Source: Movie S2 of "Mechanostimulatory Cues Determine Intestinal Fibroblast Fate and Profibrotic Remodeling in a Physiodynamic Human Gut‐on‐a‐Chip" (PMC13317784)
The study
The authors grow human intestinal fibroblasts in a gut-on-a-chip, two microchannels separated by an elastic porous silicone (PDMS) membrane, and control fluid flow and mechanical stretching independently to test how fibroblasts respond to each.

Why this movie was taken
It documents the stretching set-up with cells in place; a companion movie shows a cell-free membrane. The membrane is lined with intestinal fibroblasts; whether these are from a healthy donor or from an ulcerative colitis patient is not stated for this movie (the text cites it where patient cells are introduced). Vacuum in side chambers pulls on the membrane, set to 10% strain at 0.15 Hz (about one cycle per 6.7 s). Single-panel, real-time phase-contrast view, 20x objective, colour camera; no fluorescent marker is described, so colours report no label. By design the membrane has round pores 10 µm across, 25 µm centre to centre. No clock or scale bar is printed; the frame interval is not stated.

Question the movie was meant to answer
How do the membrane and the cells on it move while the stretching system is running?

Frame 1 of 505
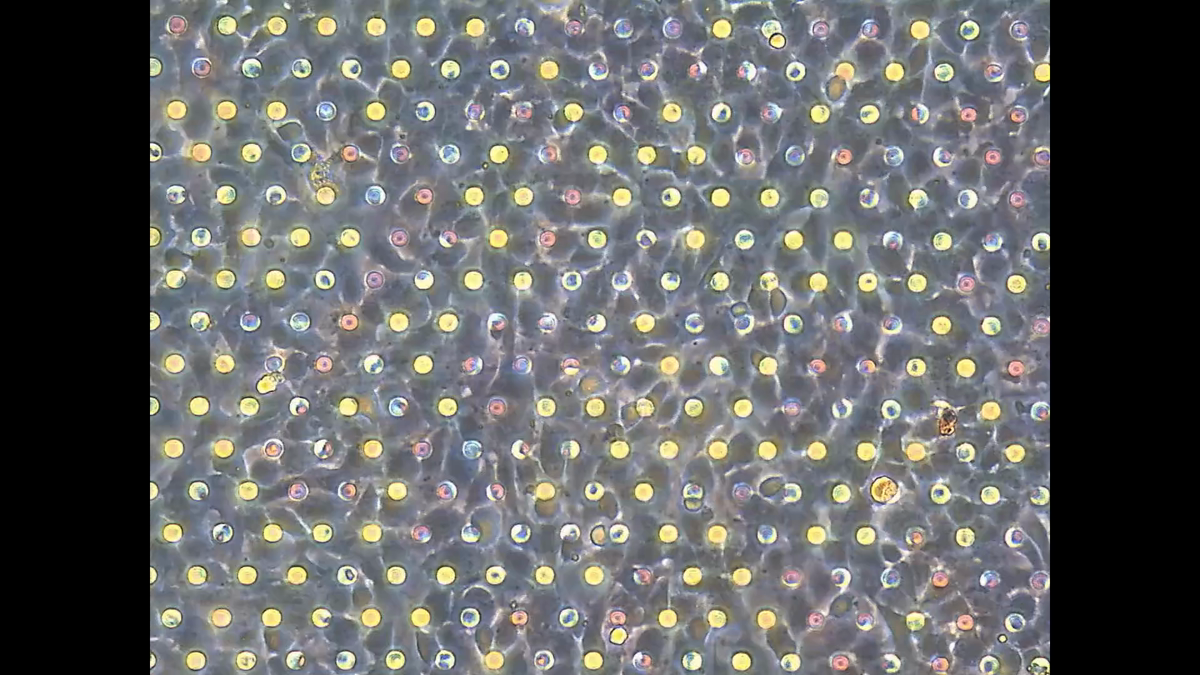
The system is a living sheet of human intestinal fibroblasts attached to an elastic, porous PDMS membrane. In the gut wall these cells build and remodel the matrix beneath the epithelium and are repeatedly deformed by peristalsis. From work in other fibroblasts, integrin adhesions couple the substrate to contractile actomyosin, so stretch can alter cell alignment, signalling and matrix production. Here, side-chamber vacuum supplies that stretch independently of flow, and the movie tests whether the cells follow the membrane through each cycle.

The fibroblasts now form a nearly continuous layer: thin, dark cell bodies meet along phase-bright, branching borders, with no obvious common orientation. They span the spaces between pores and apparently many pore mouths. Some pores look clear while others have uneven contents, probably because cell edges, processes or trapped material cover them differently, although focus and refraction could contribute. A few granular, refractile bodies sit on the layer, probably rounded or dying cells or debris.

The pores are round and their staggered rows are close to a regular hexagonal lattice, so if the design is hexagonal, the membrane is near rest rather than at 10% strain. One frame cannot establish the phase of the cycle or any cell response.

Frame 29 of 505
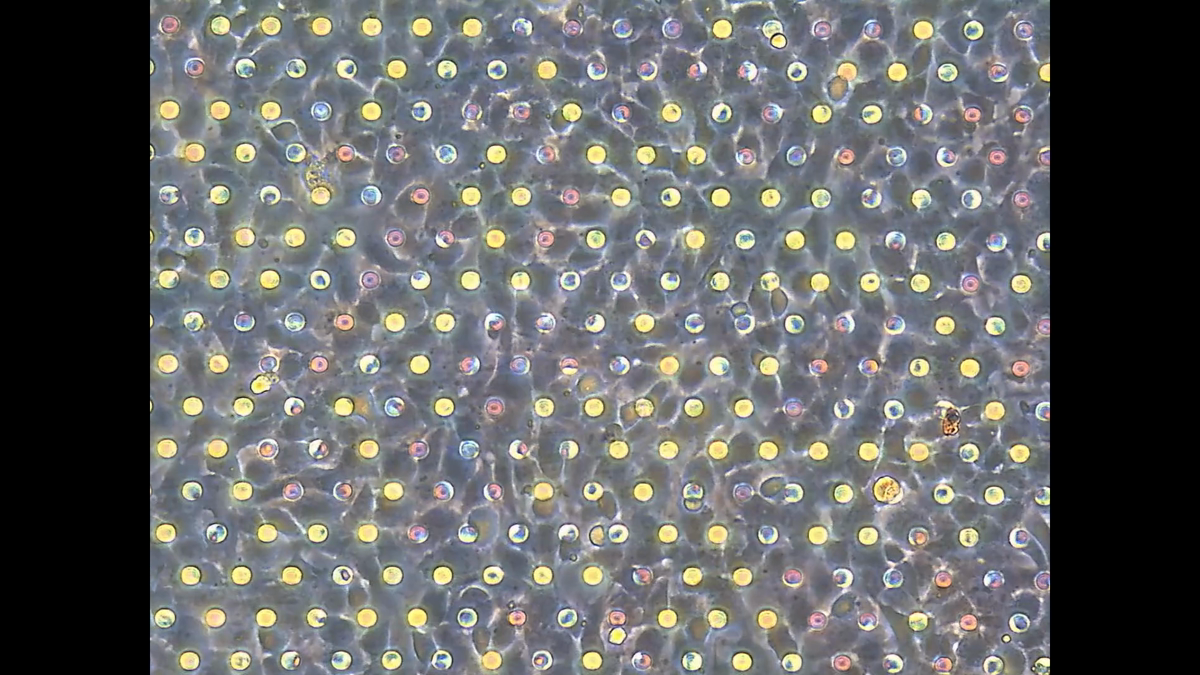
The membrane has begun a pull, and the fibroblast sheet is being carried with it. Pores and cells hold still for a little under half of this interval, then begin to shift, slowly at first and faster by its end. Pores on opposite sides move outward while those near the middle hardly move, so the sheet is stretching along one axis rather than just drifting. Spacing along that axis has grown by about 1.3%, well short of the 10% setting, with no measurable change across it. This supports the earlier reading that the movie opened near rest.

Cell borders, pore contents and even the granular bodies keep their places relative to neighbouring pores, with no visible slip or gap opening. The fibroblasts are therefore deforming passively with their substrate, probably through adhesions that pass the load to the actin cytoskeleton. An active response, such as realignment, which takes hours in other stretched fibroblasts, is not visible here.

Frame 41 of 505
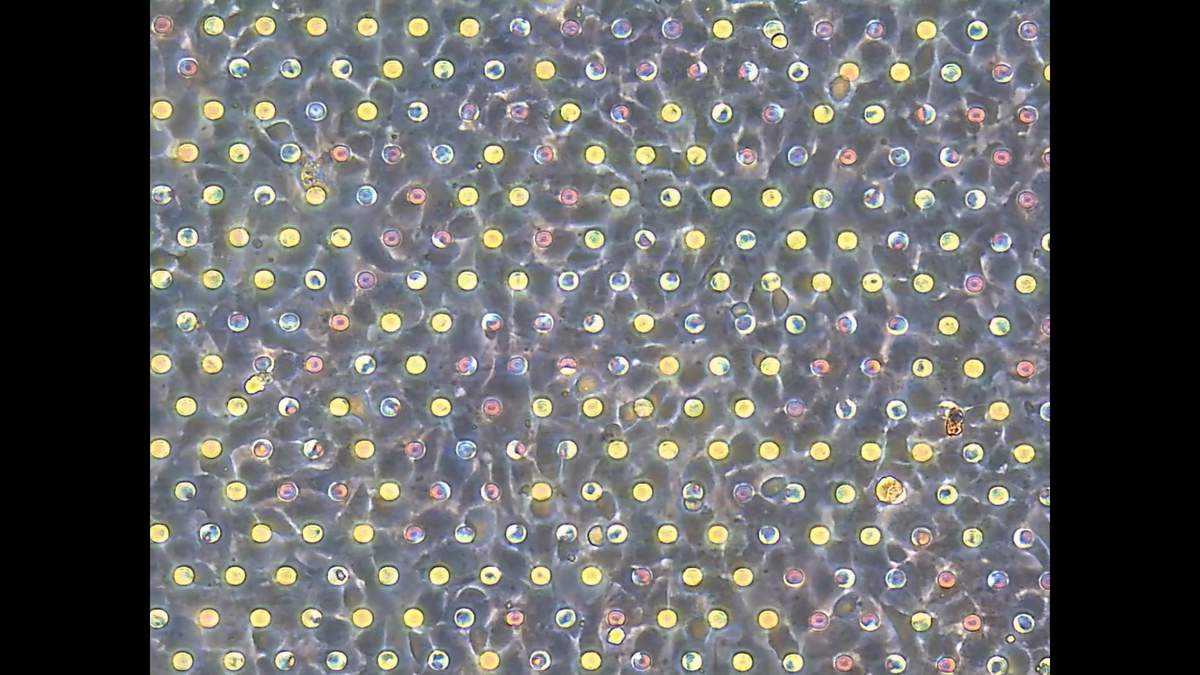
The pull continues, and the fibroblasts lengthen with the membrane in a smooth, one-directional motion with no pause or recoil. Pores toward the two side chambers keep moving apart while those near the middle stay almost fixed. Spacing along this axis gains roughly another 1.3%, bringing the total to about 2.5–3% since the start, still well below the 10% setting. The pores may be turning slightly oval along the pull.

Spacing across the axis remains essentially unchanged, probably because the membrane is held along the channel and cannot narrow freely. The attached cells would therefore gain area as well as length. In other cells, membrane folds and caveolae supply such extra surface, and Piezo channels can open within milliseconds; neither can be seen here.

Borders and rounded bodies keep their positions relative to nearby pores, including those farthest from the still centre, and no gaps open. This strengthens the case for firm adhesion and passive stretching rather than migration.

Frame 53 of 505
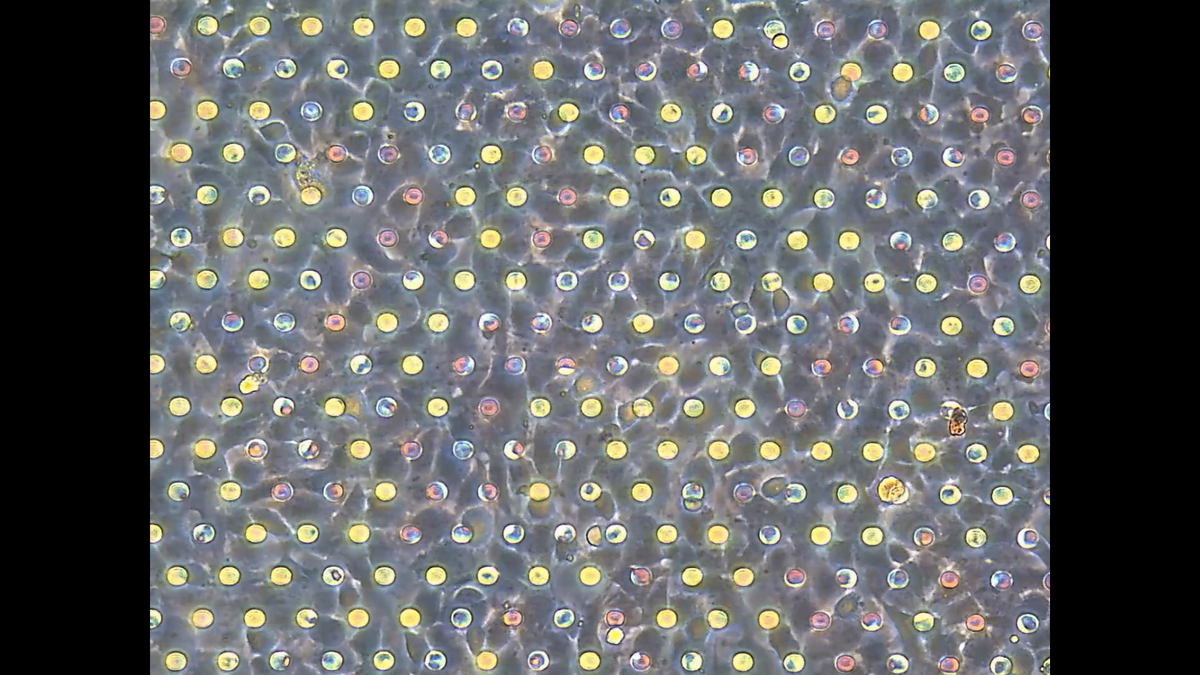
The fibroblasts are still being lengthened by the membrane at an almost unchanged rate: spacing along the pull gains about another 1.3% in the same number of frames as before, bringing the total to roughly 4%. The motion is continuous, so the pull has not reached its peak. Spacing between rows still does not shrink, and both halves of the field gain about equally, so the cells in view receive a similar average strain.

The pores now look more clearly oval along the pull. Holes in an elastic sheet generally stretch more than the sheet around them, so cell processes bridging a pore mouth may be strained more than cell parts on solid PDMS.

Borders and refractile bodies keep their places beside the same pores, and the sheet shows no tear or retraction. In other cells, this kind of load can unfold talin and recruit vinculin to adhesions; neither is visible here.

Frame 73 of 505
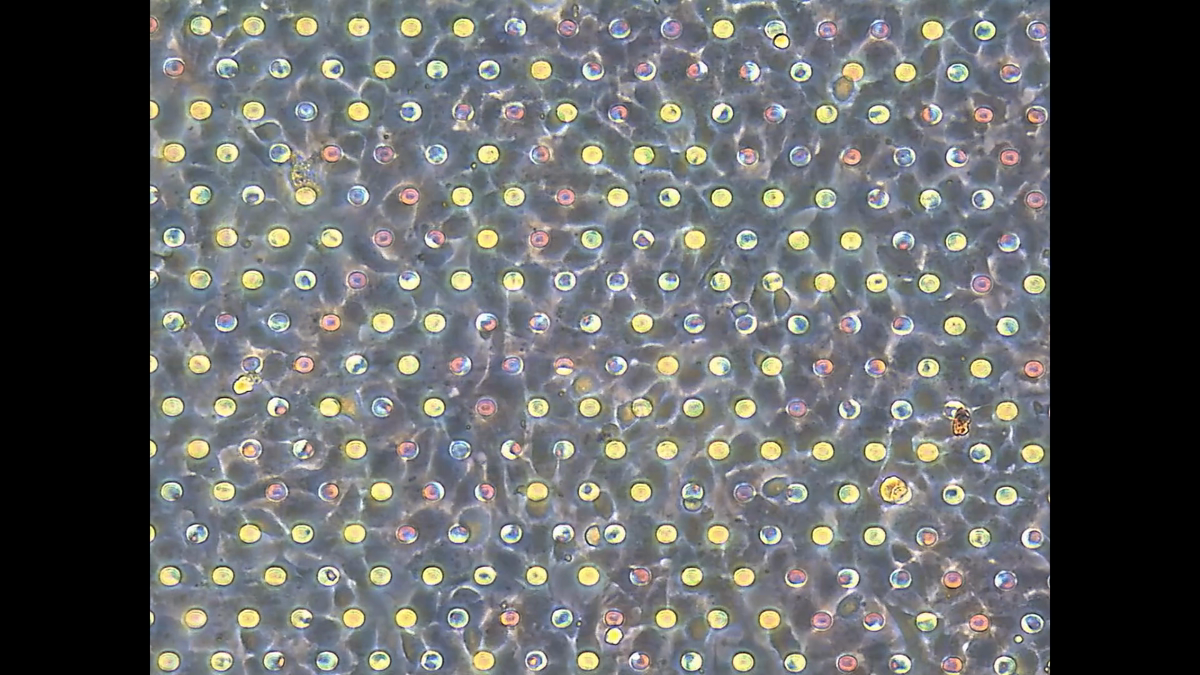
The pull is losing speed, so the fibroblasts are still lengthening but more slowly. Pore spacing along the stretch axis gains another 1.4% or so, taking the total to roughly 5.4%. That gain took more frames than the similar gains before it, and the rate falls to about half, although the pores are still creeping outward at the end. The membrane is probably nearing the top of its stroke, where elastic tension balances the vacuum, though a slower stretch of the vacuum ramp could look the same.

If this is nearly the peak, the cells in view feel little more than half the set 10% on average. The pore mouths themselves have lengthened by nearly 10%, so the setting may describe strain measured differently, perhaps at the pores, or elsewhere on the membrane.

Row spacing stays constant, and borders, pore contents and rounded bodies remain beside the same pores, so the sheet still shows no slip or tearing. In other adherent cells, tension partly relaxes when stretch is held, as crosslinks and actomyosin rearrange; this view cannot show that.

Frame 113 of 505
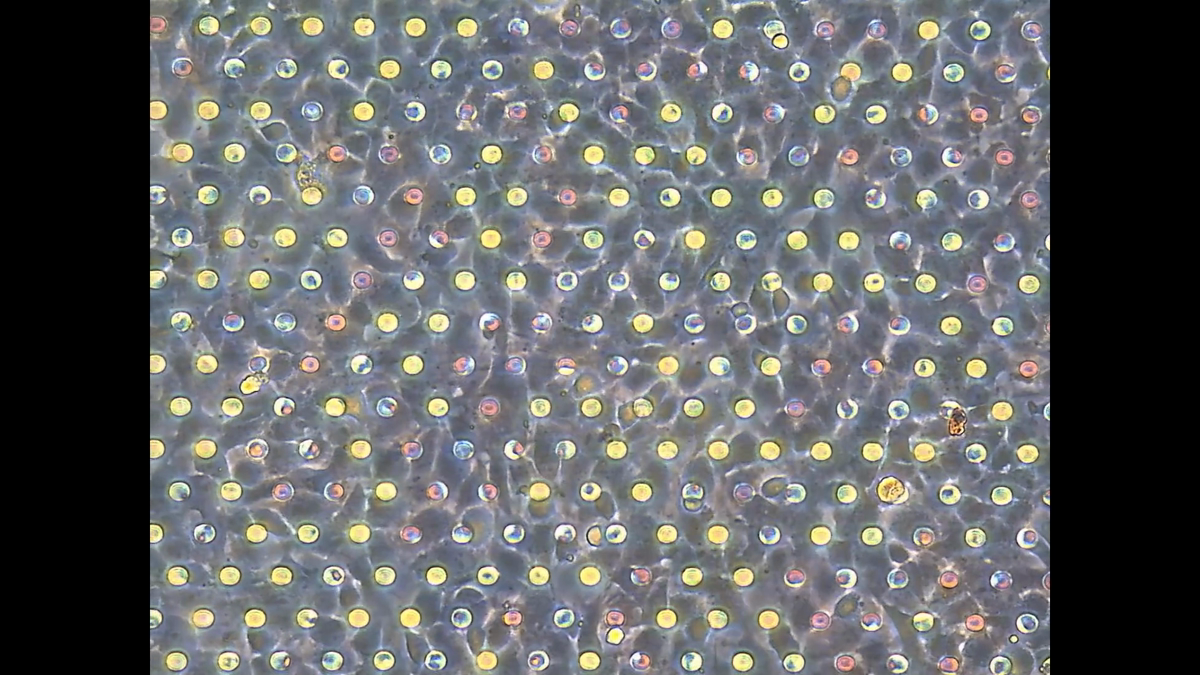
The fibroblast sheet has passed the top of its stretch and is now being let back. The cells first stay extended with almost no motion, then shorten slowly at first and faster toward the end as pores on both sides return toward the still centre. Spacing along the pull has lost roughly 1.5–2%, leaving about 4% of stretch. This reversal confirms that the earlier slowing was the approach to the peak: this first pull reached only about 5.5% in view, not 10%.

The shortening probably comes from the elastic PDMS recoiling as the vacuum is released, with the cells carried along; contraction by the fibroblasts alone would hardly produce such uniform motion across the lattice. Borders and granular bodies return beside the same pores, without visible lag, buckling or gaps, and row spacing stays constant. In other cells, quick unloading can slacken stress fibres until myosin restores tension, and spare membrane can fold back; neither is resolved here.

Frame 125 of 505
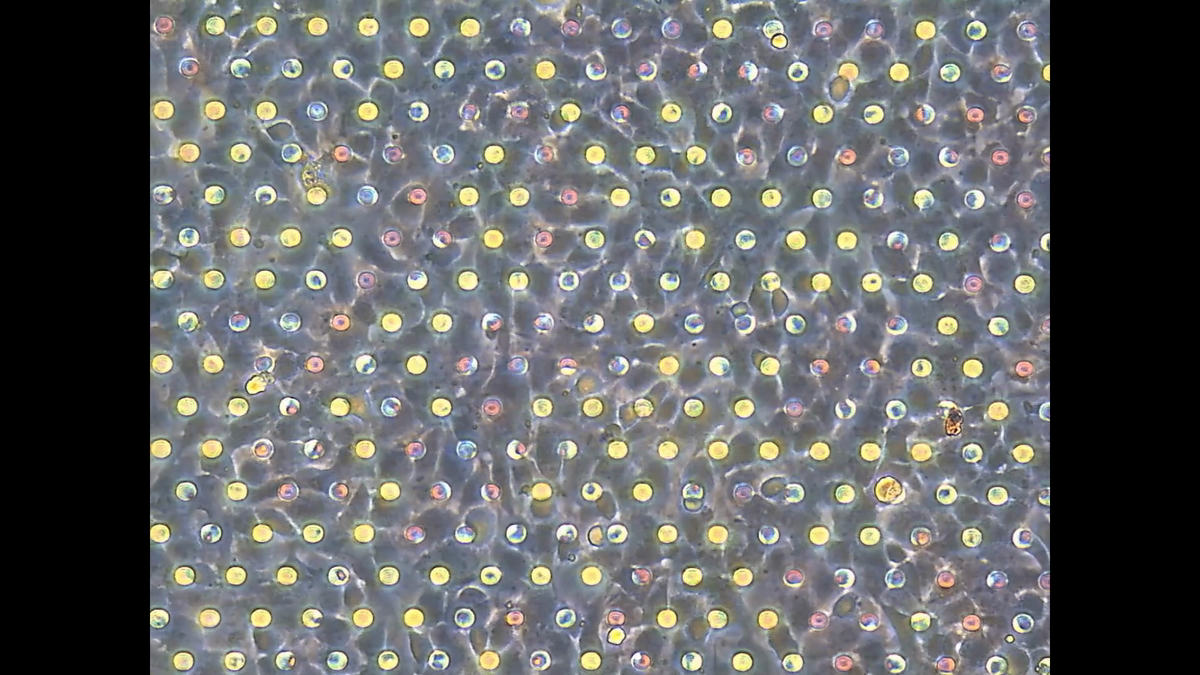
The fibroblasts are still being shortened by the recoiling membrane, now at a steady rate. Pore spacing along the pull loses about another 1.3%, leaving roughly 2.5% of stretch relative to the start, so the layer has not yet returned to rest. This is close to the gain seen over the same number of frames during the fastest part of the pull. Loading and unloading at similar speeds suggest that the vacuum waveform and elastic PDMS set the pace, with the thin cell layer adding little visible drag.

Cells at the edge toward one side chamber travel about one and a half times as far as those toward the other, yet both sides shorten by a similar fraction. The field is therefore probably off the channel midline, and the farther-travelling cells are not more strained.

Borders and granular bodies still keep their places beside the same pores, and row spacing is unchanged. Any slackening of stress fibres during this release would be too fine to see here.

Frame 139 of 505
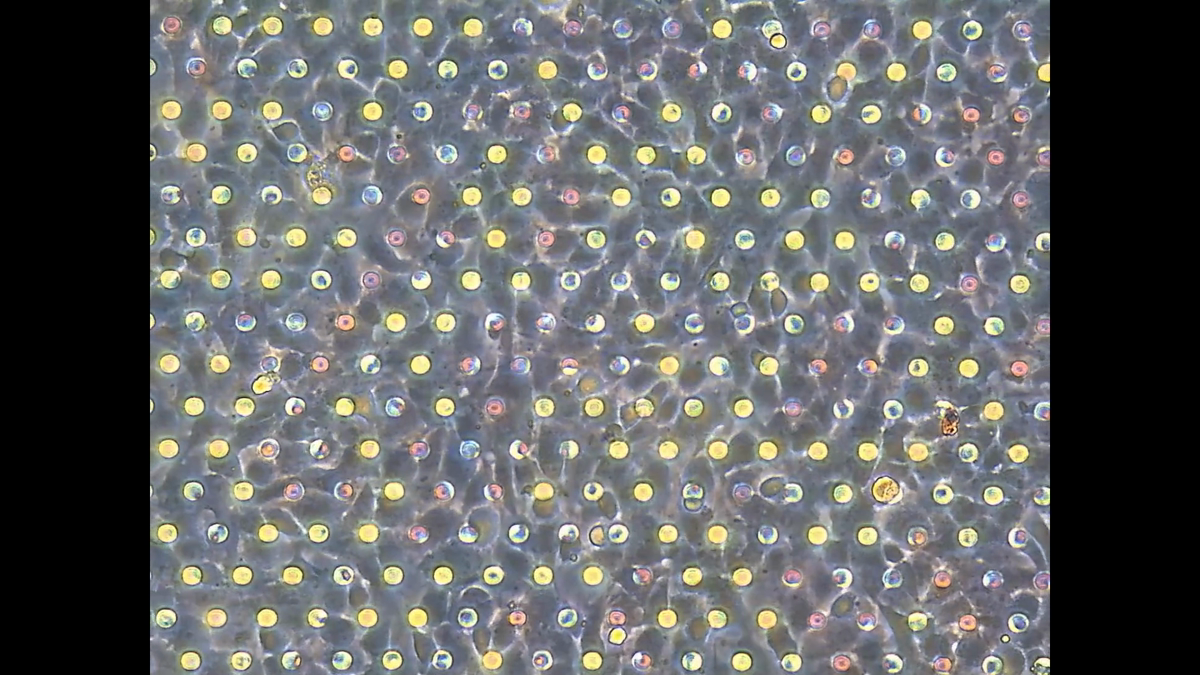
The membrane is still recoiling and shortening the fibroblasts with it, with no sign yet of stopping. Spacing along the pull loses about another 1.5%, leaving roughly 1–1.5% of stretch, so most of the first load has now been removed. Pores on both sides keep closing on the nearly still centre at a rate close to the last interval's, and they look rounder as the PDMS around each mouth relaxes.

Row spacing holds, and cell borders, pore contents and the rounded bodies return beside the same pores without visible folding or gaps. So far the layer is retracing its loading path, as expected if adhesions hold and the elastic membrane dominates. Any small lag from the cells' own viscosity would be masked by the much stiffer PDMS.

In other stretched cells, repeated unloading lets tension-sensitive adhesions and stress fibres remodel over minutes to hours; a single release like this one is too brief to show it.

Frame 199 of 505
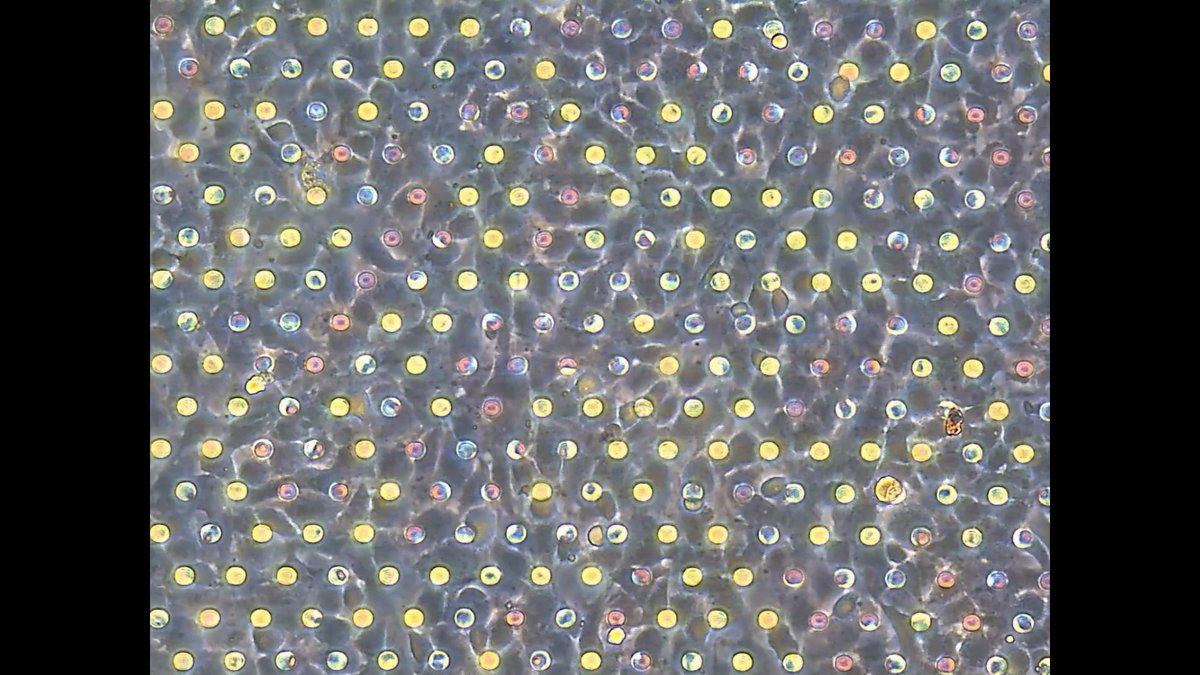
The fibroblasts finished their first stretch cycle and are now being lengthened again by a second pull. The membrane kept recoiling at first, then slowed and paused briefly at its original spacing, with no residual stretch larger than about a tenth of a percent. It then reversed and sped up. Pore spacing along the pull is now roughly 2.5% above rest, and the pores look slightly oval again.

This level recurs about 160 frames after it was reached in the first pull, so one cycle takes roughly that long; at the set 0.15 Hz, this would mean about 24 frames per second. The low point is short, under a second at that rate, so the cells get little rest between loads.

Borders, pore contents and granular bodies remain beside the same pores, so adhesions survived one full load and release without visible slip. The near-complete recovery probably reflects PDMS elasticity and says little about the cells' own recoil. In other fibroblasts, repetition over hours drives realignment; none is visible after one cycle.

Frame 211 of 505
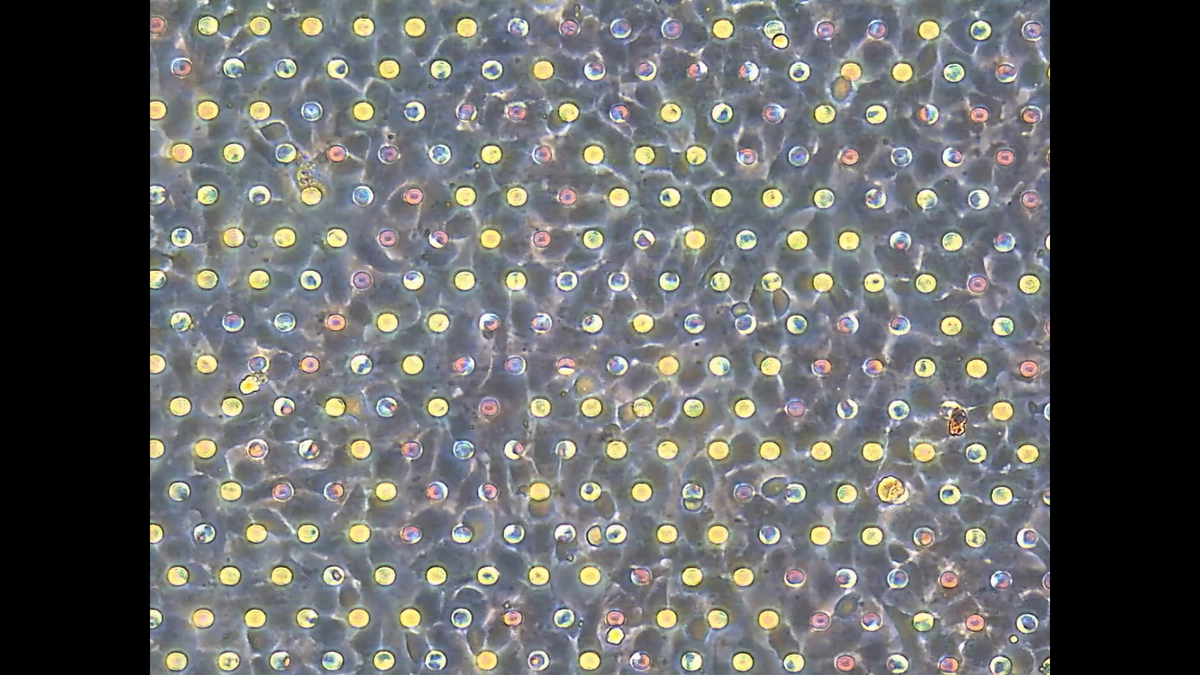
The second pull is lengthening the fibroblasts as the first did, with smooth, continuous motion and no sign of a peak yet. Pore spacing along the stretch axis gains about another 1.3%, reaching nearly 4% above rest, while row spacing stays the same. The first pull covered this range at nearly the same rate, so the layer is receiving a repeatable load. Cells toward one side chamber again travel about one and a half times as far as those toward the other, as before.

Borders, granular bodies and pore contents return to the same extended arrangement, and no gaps open between cells, so no new slip or detachment has appeared at this load. In bladder smooth muscle cells, one 4-second, 10% stretch halves cell stiffness, which then recovers over about five minutes [PMC2917357]. These fibroblasts may likewise meet the second pull in a slightly softer state, but the PDMS sets their strain, so such a change would not show here.

